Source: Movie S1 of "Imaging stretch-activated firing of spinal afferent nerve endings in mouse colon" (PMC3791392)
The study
The authors use calcium imaging in colon isolated from C57BL/6 mice, kept connected to dorsal root ganglia (L6-S2), to study spinal afferent nerve endings in the gut wall and test what circumferential stretch does to them.

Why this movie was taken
It is an example recording from colon pinned under maintained circumferential stretch. According to the caption, the field is a single myenteric ganglion of the distal colon. The tissue was loaded with Fluo-4-AM (grey, brighter when calcium rises); the dye is not specific to one cell type. Mucosa and submucosal plexus were removed. Hexamethonium (400 µM, blocks enteric synaptic transmission) and nifedipine (1 µM, blocks L-type calcium channels) were present; bath 36 °C. Single widefield view, 40× water immersion lens, 40 frames per second, shown in real time. Some frames in the file are repeats. Arrows that appear were added by the authors to mark varicosities. No scale given.

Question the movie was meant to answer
Does calcium change in nerve endings of the stretched colon, and if so, where and with what timing along an axon?

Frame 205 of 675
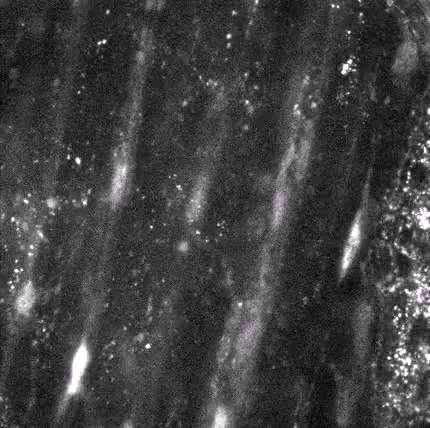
This is the wall of a mouse distal colon, held stretched around its circumference and still wired to its dorsal root ganglia. Spinal afferents have their cell bodies in those ganglia and send thin axons into the gut wall, where they branch into strings of varicosities. Stretch is thought to open mechanosensitive channels in such endings. If the endings fire, each action potential should admit calcium through voltage-gated channels that nifedipine spares, and Fluo-4 in the varicosities should brighten. At 25 ms per frame, a spike would light all varicosities of one axon almost together, whereas local calcium release could light them separately. Hexamethonium silences nicotinic enteric relays and nifedipine suppresses muscle calcium entry and contraction, so a response is less likely to be secondary to either.

Here, parallel, spindle-shaped cells cross the field, probably smooth muscle or interstitial cells of Cajal, and a few are much brighter than their neighbours. The densely granular tissue along one edge may be part of the ganglion. Scattered puncta could be varicosities, but also dye trapped in organelles, and no axon can be traced with confidence. One frame cannot separate high calcium from heavy dye loading, so no firing can be claimed yet.

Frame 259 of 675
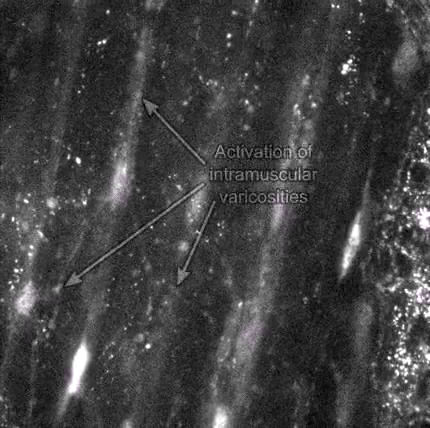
The authors' label places these endings inside the muscle, and their axon fires at least twice in this interval. Within a third of a second of the start, before the label appears, all three marked sites and other beads brighten together by roughly 20 to 45% of raw brightness. The rise is complete within about 50 ms (nominal) and fades over the next second, then a second, slightly smaller step follows just before the end. A fast rise shared by widely separated varicosities, with slow decay, is what spikes spreading through one branching axon would produce as calcium enters through channels that nifedipine spares. Calcium release inside single varicosities would not be so well timed.

A second axon is probably active too. The long fine process beside the dim rounded cell, with a varicosity further along it, brightens about a quarter of a second after the first event, when the marked axon is not stepping up, so the two run side by side but do not fire together.

Bright puncta elsewhere stay level and the tissue does not shift, so focus or motion cannot explain this. The muscle-like cells show no calcium wave or shortening, as expected with nifedipine, although the brightest spindle-shaped cell is saturated and could hide a change.

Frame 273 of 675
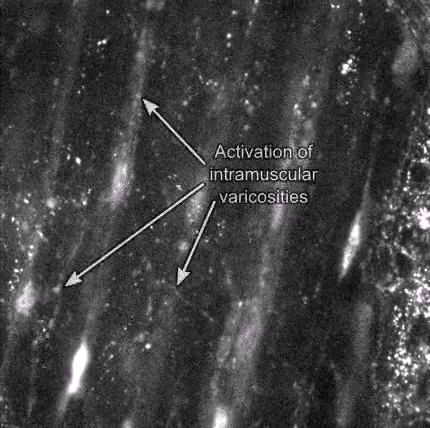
The marked axon is still loaded with calcium from its last discharge, and at the very end of this third of a second it fires again. The marked varicosities and the beads beyond the one near the dim rounded cell hold most of their earlier gain, then step up once more, by about 10 to 25%, before calcium has been cleared. Calcium from the second event therefore adds to what remains of the first, so a varicosity reports the recent firing rate as well as the latest spike.

The upper and left sites step up within the same sampled interval, and the oblique process at the central site brightens with them, as expected if one action potential, or a very short burst, reaches every branch. Each step could be either, because Fluo-4 cannot count spikes here. The second axon beside the dim rounded cell shows no comparable step. The spindle-shaped cells and the ganglion-like tissue give no sign of a muscle or enteric calcium wave that could have set the axon off.

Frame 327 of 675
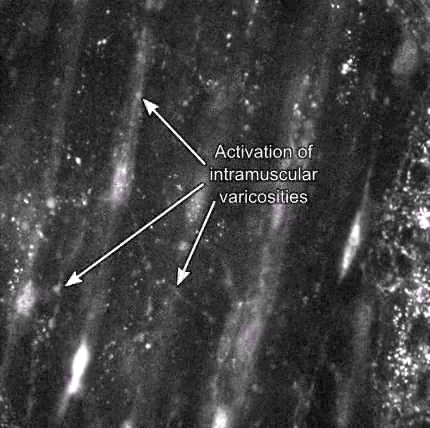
The marked axon clears calcium for about a second and then starts a new burst. Its varicosities at all three sites lose much of their previous gain together, as extrusion, buffering and mitochondrial uptake would cause. About 0.2 s before the end they step up again at the same moment, and a further step on top of it is under way in the last frame. Repeated steps this close together mean calcium enters faster than it can be removed, so the signal climbs like a staircase.

The second axon, running beside the marked one near the dim rounded cell, shows a smaller rise of its own about 0.2 s before the marked axon's burst. Its separate timing suggests another parent neuron, or at least another spike-initiating site.

The pull on the wall is maintained, yet the axon was quiet for about a second, so a steady stretch is being answered with intermittent firing. The muscle-like cells do not shorten or flash beforehand, so an active contraction is an unlikely trigger.

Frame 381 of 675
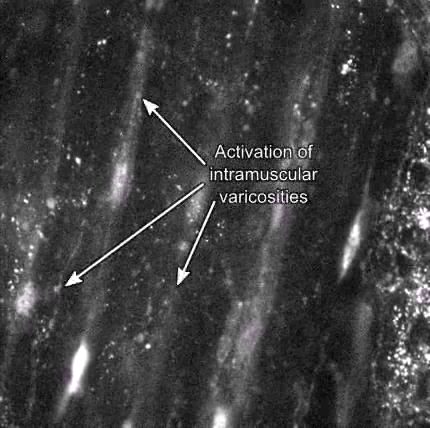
The marked axon completes its burst and then clears calcium. Its varicosities keep stepping up for about a quarter of a second, to their highest level so far, roughly 35 to 60% above the level before the burst, and all three marked sites rise and fall together. Half the gain is gone about 0.3 to 0.9 s after the peak, differing among beads, probably because their size, buffering and pumps differ. The oblique process at the central site is a clear thin line during the burst and nearly lost afterwards, because calcium makes this fine branch visible.

The fine process beside the dim rounded cell does the opposite. It and the beads in line beyond it step up about two-thirds of a second into the interval, while the marked axon is already fading. This is a second axon running alongside the first, firing at its own time. Two neighbouring axons under the same stretch but out of step suggest that each generates its own spikes, and a focus change would not brighten one string of beads while dimming another beside it.

The muscle-like cells show no calcium wave or contraction.

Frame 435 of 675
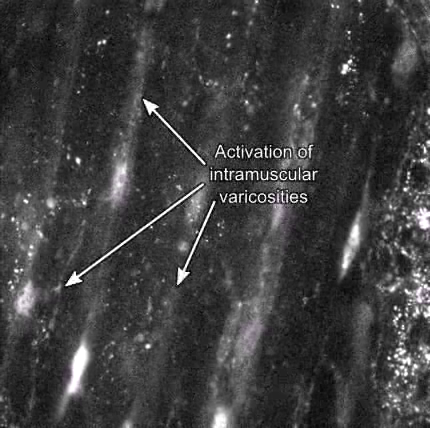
The marked axon is silent for this 1.35 s and finishes clearing calcium from its burst. Its varicosities at all three sites decline slowly to a plateau near their level before the burst, with no new step, and the oblique process at the central site is barely traceable. This pause, under unchanged stretch, shows that firing comes in bursts rather than as a continuous train.

The second axon, beside the dim rounded cell, behaves differently. Its process and beads stay bright, with small further rises early and again a little after the middle. Repeated firing at a low rate would do this, each discharge adding calcium before the last has been cleared, though its steps are small and less certain than those of the marked axon. One ending resting while its neighbour stays active suggests that they differ in threshold, adaptation or local strain on their membranes.

The puncta between the broad muscle-like cell and the ganglion-like tissue show no brightening that stands out from noise. The muscle-like cells neither flash nor shorten.

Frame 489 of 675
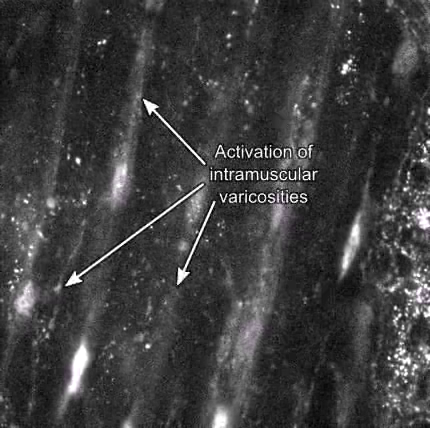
The marked axon fires after more than two seconds without a discharge. About a quarter of a second into the interval all three marked sites, including the upper one, brighten within roughly 100 ms by about 30 to 60%, then fade, losing half the gain in about 0.5 to 0.8 s. The steep rise probably reflects several spikes too close together to separate, followed by slower buffering and extrusion.

The active beads now trace one branching axon. A varicose line runs from the upper site along the spindle-shaped cell, divides near its far end, and sends one branch to the varicosity near the dim rounded cell and another to the oblique process at the central site. A shared parent explains why the sites light together. The varicosities gain more than most stretches of axon between them, as expected if they hold more calcium channels or simply more dye.

The second axon, beside the dim rounded cell, was already bright. It shows a small rise just before this discharge and further small rises later, so its slower course belongs to a different axon. Nearby puncta stay level and the muscle-like cells do not shorten, so neither focus nor contraction is a likely cause.

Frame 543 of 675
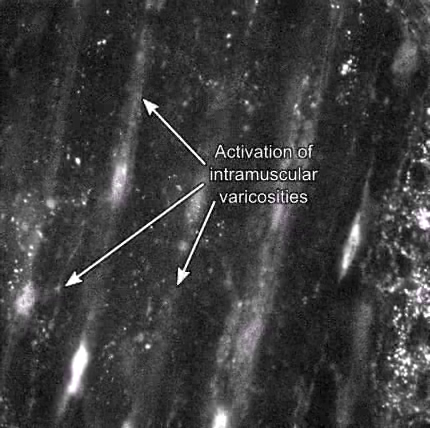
The marked axon returns to resting calcium with no new discharge. Its varicosities at all three sites decline together and have nearly levelled off by the end, so the axon again rests for more than a second although the stretch persists.

The second axon, beside the dim rounded cell, stays bright for roughly the first two-thirds of a second to a second, then its process and aligned beads begin a steady fall. That is what would follow if a low-rate discharge stopped: calcium entry ends, and extrusion and mitochondrial uptake bring the level down. The beads near the left site therefore fade on two schedules because they belong to two axons lying side by side, not because one axon clears calcium unevenly.

Bright puncta nearby hold their level, so the fading is mostly not a focus effect. The spindle-shaped cells neither flash nor shorten.

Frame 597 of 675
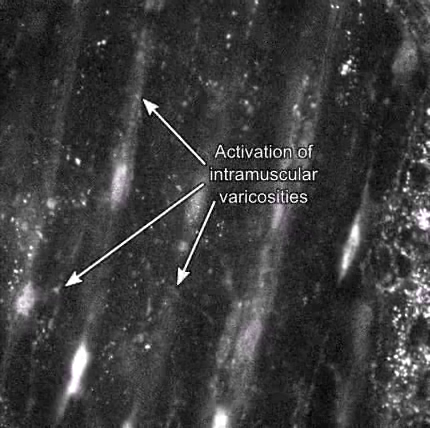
The marked axon fires a new burst. From about 0.2 s into the interval all three marked sites, the upper one included, climb in three steps some 0.2 to 0.25 s apart, a nominal 4 to 5 per second, to roughly 35 to 65% above the starting level. Each step is one spike or a very short group, adding calcium before the last has been cleared. After the third the signal falls, losing half the gain in about half a second. The oblique process at the central site appears as a thin line during the burst and weakens after it.

The beads brighten in the same sampled intervals along every branch, so the spikes spread through the whole tree rather than starting separately in each ending.

The second axon, beside the dim rounded cell, does not join in. Its calcium goes on falling, so the burst is not driven by something that excites every nearby fibre, such as a tug on the tissue. Nearby puncta stay level, and the muscle-like cells neither flash nor shorten, making a contraction an unlikely trigger.

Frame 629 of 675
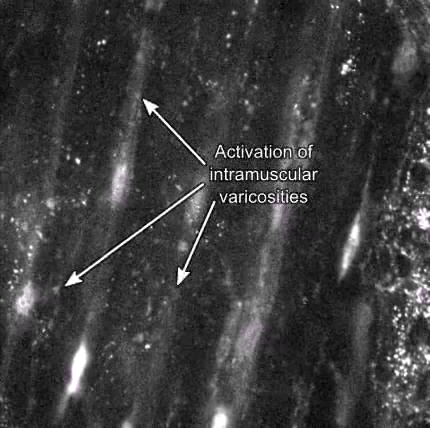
The marked axon clears calcium after its burst and does not fire again in these 0.8 s. The varicosities at all three sites, including the upper one, fall together to near their level before the burst, and the oblique process at the central site is close to background. This fits calcium being buffered and extruded in an axon that is silent between bursts although the stretch persists.

The second axon, beside the dim rounded cell, has sunk to its lowest level of the recording so far, so it has probably stopped firing, although slow bleaching could add to such a gradual fall. Nearby bright puncta hold their level and the tissue moves little, so the fading is unlikely to be mainly a depth shift. The fading also includes the unbinding of calcium from Fluo-4, so it sets only a slow limit on how fast the axon clears calcium. The spindle-shaped cells neither flash nor shorten, so there is still no sign of active muscle tension.

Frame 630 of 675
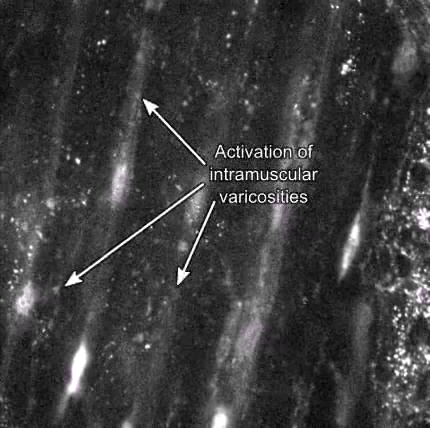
The nerve endings show no change over this single 25 ms step: all three marked sites, the muscle-like cells and the ganglion-like tissue look the same. Calcium entry during a spike can brighten a varicosity within a frame or two, whereas clearance takes hundreds of milliseconds. A step this short could therefore catch the onset of a discharge but would barely register the decline described before.

Even the fine grain looks essentially unchanged. This is probably one of the file's repeated frames, so little or no biological time may have passed, and the lack of change is not evidence that the endings were silent. It neither supports nor weakens the reading of intermittent firing under maintained stretch.

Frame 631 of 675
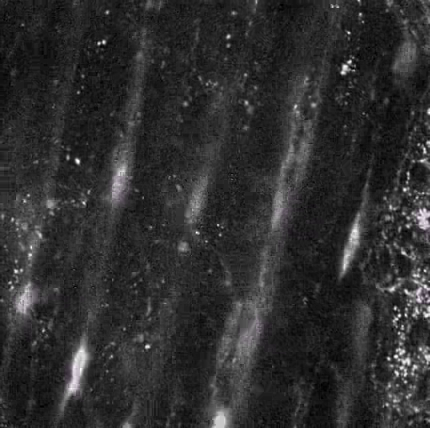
The nerve endings show no identifiable discharge across this step. The authors' labels vanish and the whole field loses about a fifth of its brightness, in nearly the same proportion in muscle-like cells, ganglion-like tissue and background. Unconnected cell types could not lower their calcium in step within about 25 ms, and nothing shifts or shortens. An edit to the film, such as the start of a fade-out, is therefore the likely cause.

A fine curved process between the central site and the broad muscle-like cell can be seen, but nothing about it points to firing. Brightness should not be compared across this break, and the case for intermittent firing is unchanged.

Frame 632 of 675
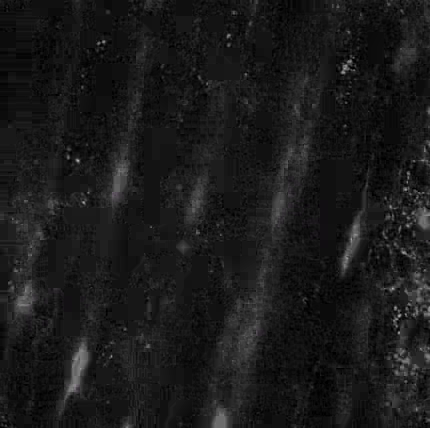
The nerve endings show no interpretable response over this step, because the whole field dims together to little more than half its previous level. The muscle-like cells, the ganglion-like tissue, the scattered bright puncta and the background all lose a similar proportion of signal within a nominal 25 ms while staying in place. Calcium could not do this: pumps and buffers typically need hundreds of milliseconds to clear it, and separate cell types would not fall in step. Dye trapped in organelles, which probably accounts for some of the puncta, should hardly change at all.

A fade-out added in editing is therefore the likeliest cause, with compression erasing fine texture. The fine curved process near the central site is now nearly lost, along with other faint detail, so its disappearance does not indicate that an axon stopped firing. The spindle-shaped cells keep their shape and position, with no visible contraction. The case for intermittent firing under stretch rests on the earlier part of the recording.

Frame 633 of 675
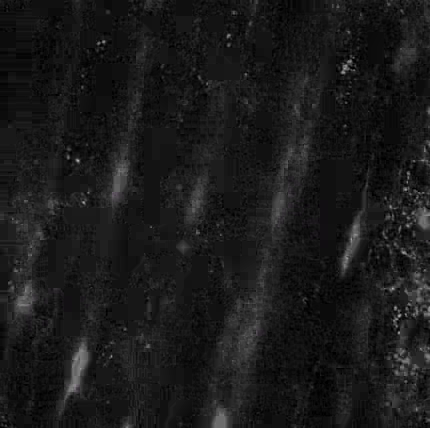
The nerve endings show no change over this nominal 25 ms step, and neither do the muscle-like cells, the scattered puncta or the ganglion-like tissue. Even the fine grain is the same, which living tissue imaged afresh would not give, because photon noise alone would alter it. This is therefore almost certainly a repeated picture in which no biological time passed, and it cannot show whether the afferents were silent or firing.

The dimming seems to pause only because the picture is repeated, so the pause is no sign of calcium reaching a new resting level and does not count against a fade-out. The spindle-shaped cells keep their length and position, but in a duplicate this says nothing new about contraction. The case for intermittent firing under maintained stretch is unchanged.

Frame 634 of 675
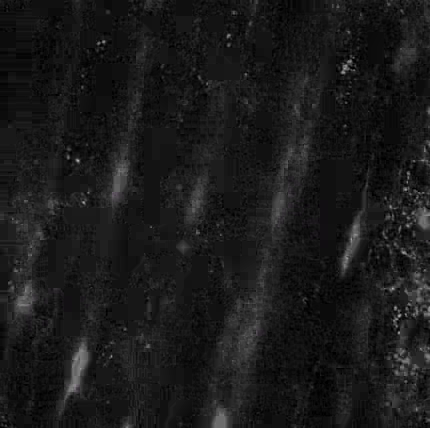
The nerve endings again show no change, and neither do the muscle-like cells, the scattered puncta or the ganglion-like tissue, down to their fine grain. As in the previous step, this is almost certainly a repeated picture, so little or no biological time has passed. It cannot show whether the afferents were silent or firing, or whether the muscle-like cells held their length.

A repeated picture carries no information about whether the dimming has stopped, so a fade-out remains the likeliest reading. Calcium clearance remains a poor explanation, since it would not drop in every cell type at once and by the same proportion. The case for intermittent firing under maintained stretch is unchanged.

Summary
Spinal afferents send axons from dorsal root ganglia into the colon wall, where they branch into varicose endings. Stretch probably opens mechanosensitive channels there, and spikes then admit calcium that Fluo-4 reports. The movie shows a muscle layer crossed by fine nerve branches, with probable ganglion along one edge.

One branching axon, which carries all three marked sites, discharges repeatedly. Counted from the first fully visible frame (nominal 25 ms per frame), it fires at about 0.4 s, at 1.4 and 1.7 s, in a burst at 2.9–3.3 s, at 6.1 s and in a three-step burst at 8.7–9.1 s. Each step rises within about 50–100 ms in every branch. After the three strongest discharges, half the gain is lost in roughly 0.3–0.9 s. A second axon running alongside, near the dim rounded cell, fires at other times: small rises at about 0.6 and 2.7 s, a larger one at 3.7 s, a sustained high level to about 8 s, then a long fall. The muscle-like cells neither shorten nor show a calcium wave, so active contraction is an unlikely trigger. The final dimming is a fade-out.

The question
Calcium does change in nerve endings of the stretched colon, as intermittent transients. They appear in varicosities and, more weakly in most places, in the axon between them. Along the marked axon the timing is shared: all three sites rise within the same sampled interval of about 50 ms in each discharge (compare frames 217 and 219, 257 and 261, 317 and 335, 443 and 451, 547 and 571). That fits action potentials invading the whole tree, with calcium entering through channels that nifedipine spares, and is too fast to resolve where a spike starts. Puncta outside the axons stay level and the tissue drifts little, so focus does not explain it.

Without an unstretched period, the movie cannot show that stretch caused the firing. Nor does it identify the axons: branching endings that arise from one parent and run parallel to the fibres are traced spinal afferents in mouse circular muscle (PMC4226564), but enteric or sympathetic axons could also be varicose.

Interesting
1. Two axons lie side by side under the same stretch but fire out of step, one in bursts and the other probably as a sustained low-rate discharge. Each probably has its own spike-initiating site, threshold or rate of adaptation. Confidence is high that their timing differs, low for the cause. Graded stretch with simultaneous nerve recording, and tracer filling from the dorsal root ganglia, would test this.

2. Stretch is steady but firing is not. Slow adaptation, slow cycles of membrane excitability or small unseen changes in local tension could break it into bursts. Pelvic muscular afferents adapt more slowly to maintained distension than splanchnic ones (PMC6288476). Confidence in intermittency is high. Recording before, during and after stretch, with tetrodotoxin or a blocker of mechanosensitive channels, would separate these.

3. Varicosities gained more than most stretches of axon between them. They may have more calcium channels, or simply more volume and dye. The difference is clear, its cause is not. A calcium sensor in afferents with a calcium-insensitive reference would test it. The brightest spindle-shaped cell is saturated, so its own calcium cannot be judged; Kit labelling and lower exposure would show what it is and whether it is active.

